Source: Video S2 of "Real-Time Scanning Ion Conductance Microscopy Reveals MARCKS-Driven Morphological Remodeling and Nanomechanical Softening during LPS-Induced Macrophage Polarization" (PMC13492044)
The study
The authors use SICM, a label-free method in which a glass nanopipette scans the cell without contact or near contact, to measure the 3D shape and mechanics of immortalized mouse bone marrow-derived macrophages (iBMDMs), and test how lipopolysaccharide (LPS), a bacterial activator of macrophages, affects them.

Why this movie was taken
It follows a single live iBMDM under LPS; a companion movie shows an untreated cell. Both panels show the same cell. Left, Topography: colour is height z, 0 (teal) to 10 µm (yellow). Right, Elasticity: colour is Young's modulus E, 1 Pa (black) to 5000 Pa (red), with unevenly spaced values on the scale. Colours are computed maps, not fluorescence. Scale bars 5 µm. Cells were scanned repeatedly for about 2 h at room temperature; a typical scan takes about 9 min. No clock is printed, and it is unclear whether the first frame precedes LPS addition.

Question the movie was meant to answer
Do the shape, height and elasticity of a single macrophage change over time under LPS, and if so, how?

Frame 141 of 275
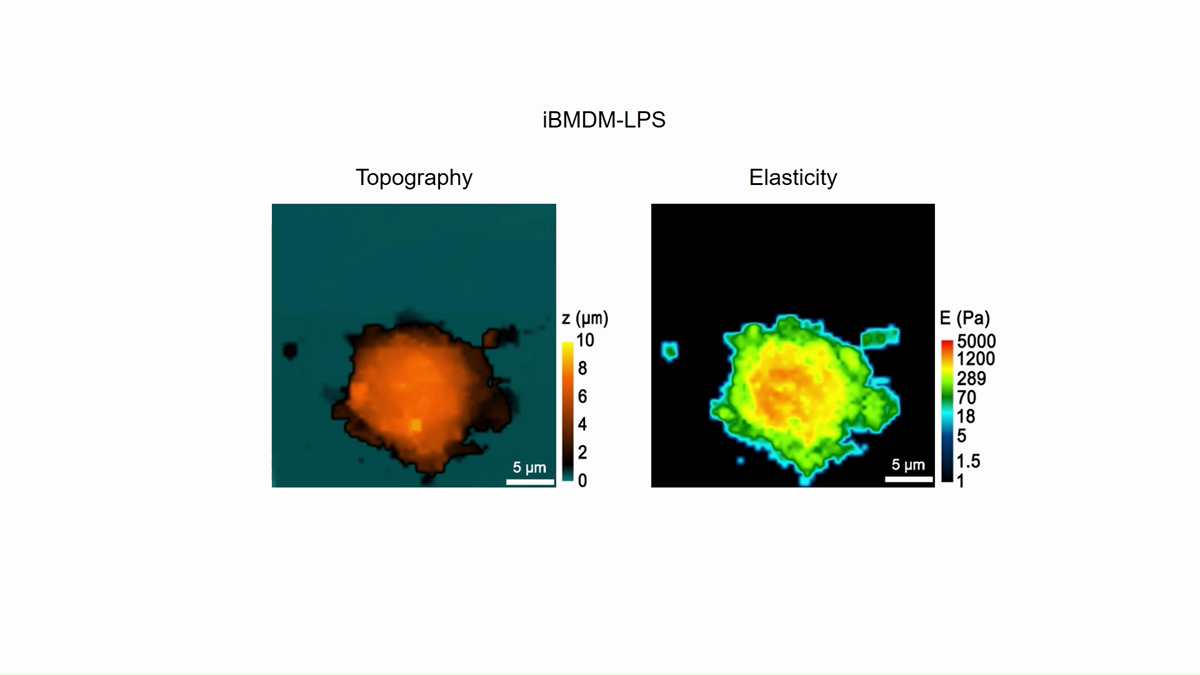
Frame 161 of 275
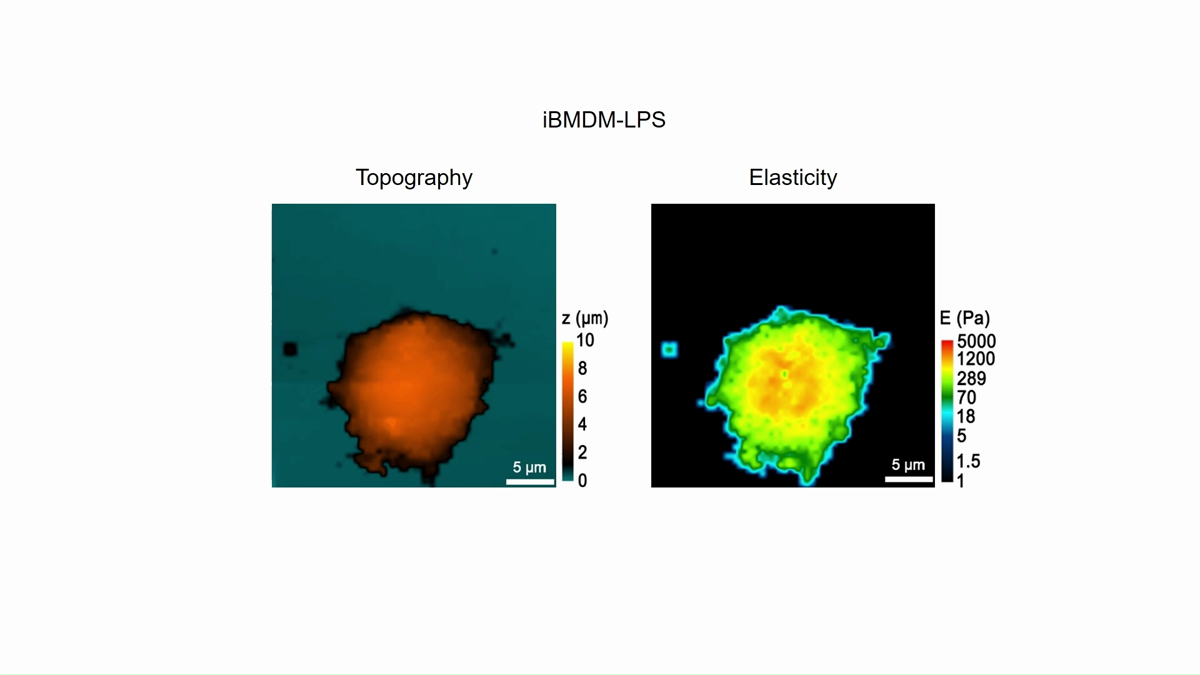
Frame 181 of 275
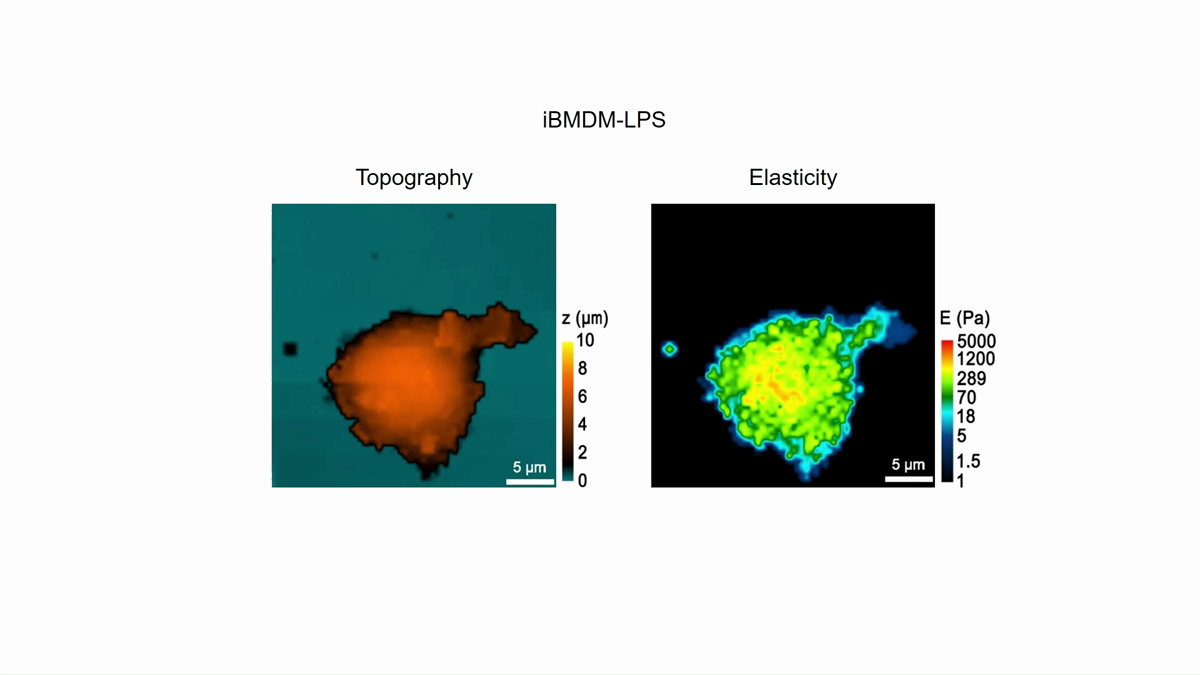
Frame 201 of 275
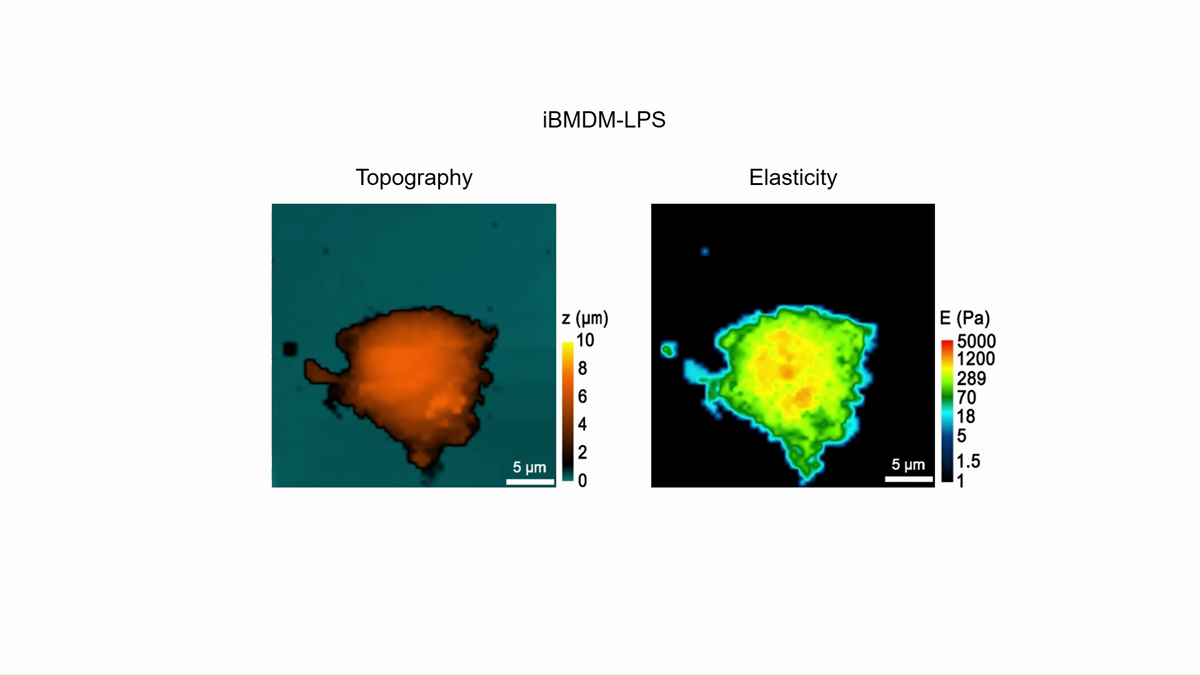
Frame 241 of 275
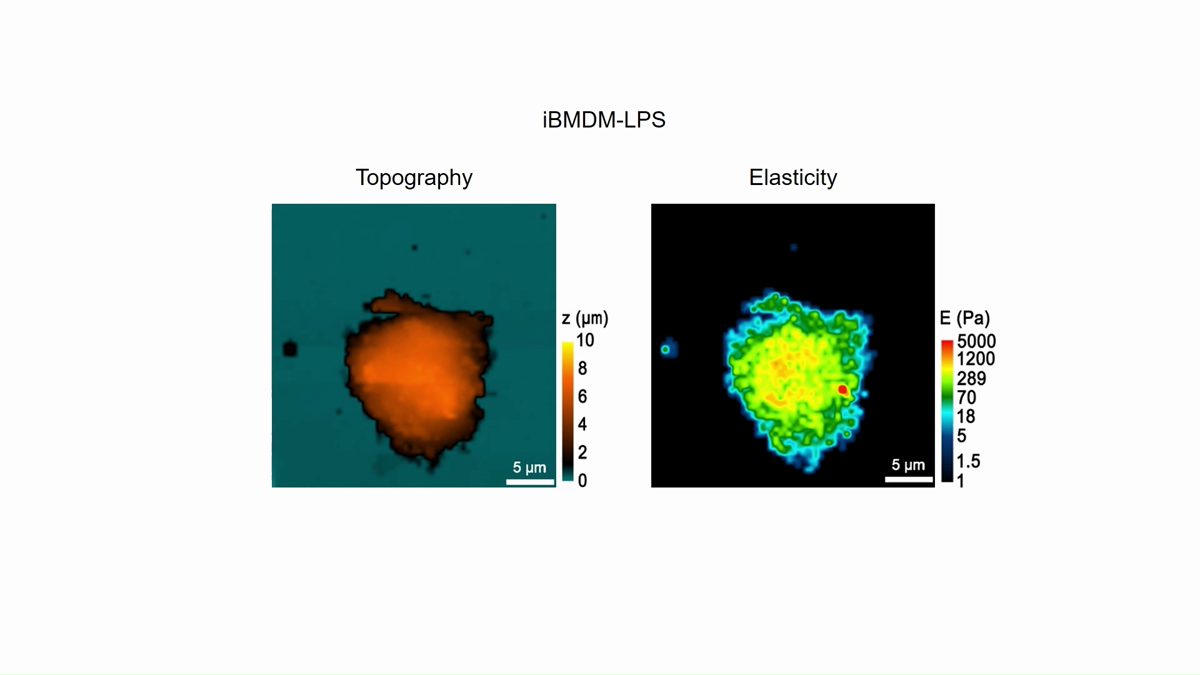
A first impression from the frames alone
One corner of the macrophage stays fixed for about six scans while other protrusions turn over. Seen: the corner's end keeps nearly the same distance and direction from the speck from frame 141 to 226, within roughly 1 µm. It withdraws by only about 1 µm at 241. It thickens by 201, and the edges running to it are fairly straight at 161-201. Meanwhile, side lobes, a long process and a soft process elsewhere come and go. At about 9 min per scan, it lasts roughly 45 min. My notes described this tip scan by scan and missed how constant its position is, so the summary's view that protrusions are mostly short-lived needs this exception. Known: straight or concave edges between fixed points are typical of contractile cells held at adhesions. Inference: the spread shape may depend on a few lasting anchors that appear with spreading. No comparable fixed corner is evident in the compact phase. Caution: the corner lies within about 1 µm of the scan border, so part of it may be cut off.

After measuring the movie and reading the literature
One corner of a macrophage stays put
In one LPS-treated macrophage, one pointed corner stayed within about 1.5 µm of the same place in six consecutive scans (about 45 minutes) while other bulges came and went, but it touched the image edge in up to three of the six, and the one untreated cell filmed also kept returning to one fixed spot.

What could not be tested comes first: no adhesion was imaged, nothing was seen between scans, and there is one corner in one LPS-treated cell. Within those limits, its stillness is mostly real, partly censored by the scan border, and no evidence for an LPS-specific anchor.

The movie is 14 held scans. Frames 141-255 are six images, scans 8-13, spanning about 45 min. The speck beside the cell shifts by at most 0.2 µm over them, so drift is excluded. The corner is present in 6 of 6 scans, and its end spans 1.0 µm along the border and 1.5 µm toward it. It is the longest-lived protrusion at all 12 tracking settings: six scans when links of 1.5-2 µm are allowed, five at 1 µm. The next longest reaches 2-3 scans, or up to 4 with 3 µm links. Random rotation of each scan gave no six-scan track in 5000 runs, although that null ignores cell polarity.

Several measurements count against a strong reading. The corner reaches the last image row in scans 8 and 9, and in the height map also in scan 11, so its true end is unknown there; it is clear of the border only in scans 10, 12 and 13. The upper-left edge, far from any border, is equally quiet. By scan 14, with the field moved by 5.1 µm and 6 µm free below the cell, the point is gone although the cell is still spread. The spread shape therefore does not depend on it.

The one untreated cell stays round, yet a thin wisp recurs at one place in seven scans, sometimes joined to the cell and sometimes separate. It could be a tether, a retraction fibre or residue. A recurring site thus needs neither LPS nor spreading, although no control corner was tracked beyond four scans.

The likeliest cause is a local, longer-lived attachment, by inference. Letting go and returning to the same patch between scans remains possible.

The paper describes spreading and softening, not corners. The supplement shows pointed actin-rich processes in fixed LPS cells and pointed LPS cells cut by the border. The main figures could not be opened. The nearest known result is the stable, quiescent tail of spreading fibroblasts; arcs spanning adhesion sites are also established. What is left as new is one instance in one macrophage. A wider field with paxillin or interference reflection, in many cells, would decide it.

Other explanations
1. Border censoring makes the corner look more constant than it is (certain contributor; sole cause about 15%). For: last row reached in 2-3 of 6 scans. Against: the border cannot fix x, and 3 scans show the end inside the field.

2. Repeated collapse and re-formation at one place, such as a sticky patch or residue (about 18%). For: scans are about 9 min apart; scan 9 has a second bottom lobe; the control wisp is sometimes detached. Against: a tip in 6 of 6 scans. Untested.

3. A less mobile side of a polarised cell, with no special attachment at the corner (about 7%). For: the upper-left edge has equally low SD; an upper-right corner links over 4 scans at 3 µm. Against: no other track in this cell passes 3 scans at 2 µm or less; random rotation gave 0 of 5000 six-scan tracks, though it does not model polarity.

4. Stage drift or repeated frames: excluded.

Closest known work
Nearest: PMC7463699 (opened): spreading fibroblasts form stable, non-protruding concave regions and a quiescent tail; it cites long-lived adhesions that stabilise the tail. Same: a stable part of the margin beside active protrusion. Differs: fibroblasts on fibronectin, adhesions imaged. Left as new: only the instance, one corner of one LPS-treated macrophage followed by SICM in six scans.

PMC8391736 (opened): inward-curved actin arcs spanning adhesion sites, explained by tension. Differs: U2OS cells, micropatterns.

PMC3507925 (opened): A549 cells spread into an angular shape that is remodelled by protrusion and retraction. Differs: no macrophages; single corners not followed in the passages read.

PMC4848558 (opened): cites impaired retraction of tail and extensions in RhoA/RhoB-null macrophages; studies monocytes. Differs: no fixed corner under LPS.

PMC5500533 (opened): fast SICM of spread platelets, edge waves and protrusions tracked. Differs: no fixed corner in the passages read.

PMC3729947 (opened): paxillin and adhesion turnover in bone marrow macrophages. Differs: no corner tracking in the passages read.

Nine searches found no paper that tracks a fixed corner by SICM in an LPS-treated macrophage.

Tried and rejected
Drift: rejected by the speck. Repeated scans: rejected. 'Absent where it should be': failed, since the control has its own recurring spot. Control wisp centroids in scans 3 and 7 discarded because the window was filled (identical counts); the others are limited by the window and supported by eye. The peak tracker misses the control wisp when it is detached from the cell mask, so control lifetimes are not a fair comparison. Tighter linking (1 µm) shortens the corner's run to 5 scans; looser linking (3 µm) lets an upper-right corner reach 4 scans. Line-tension fitting of the flanks was not attempted: contours are blocky and the corner is cropped.

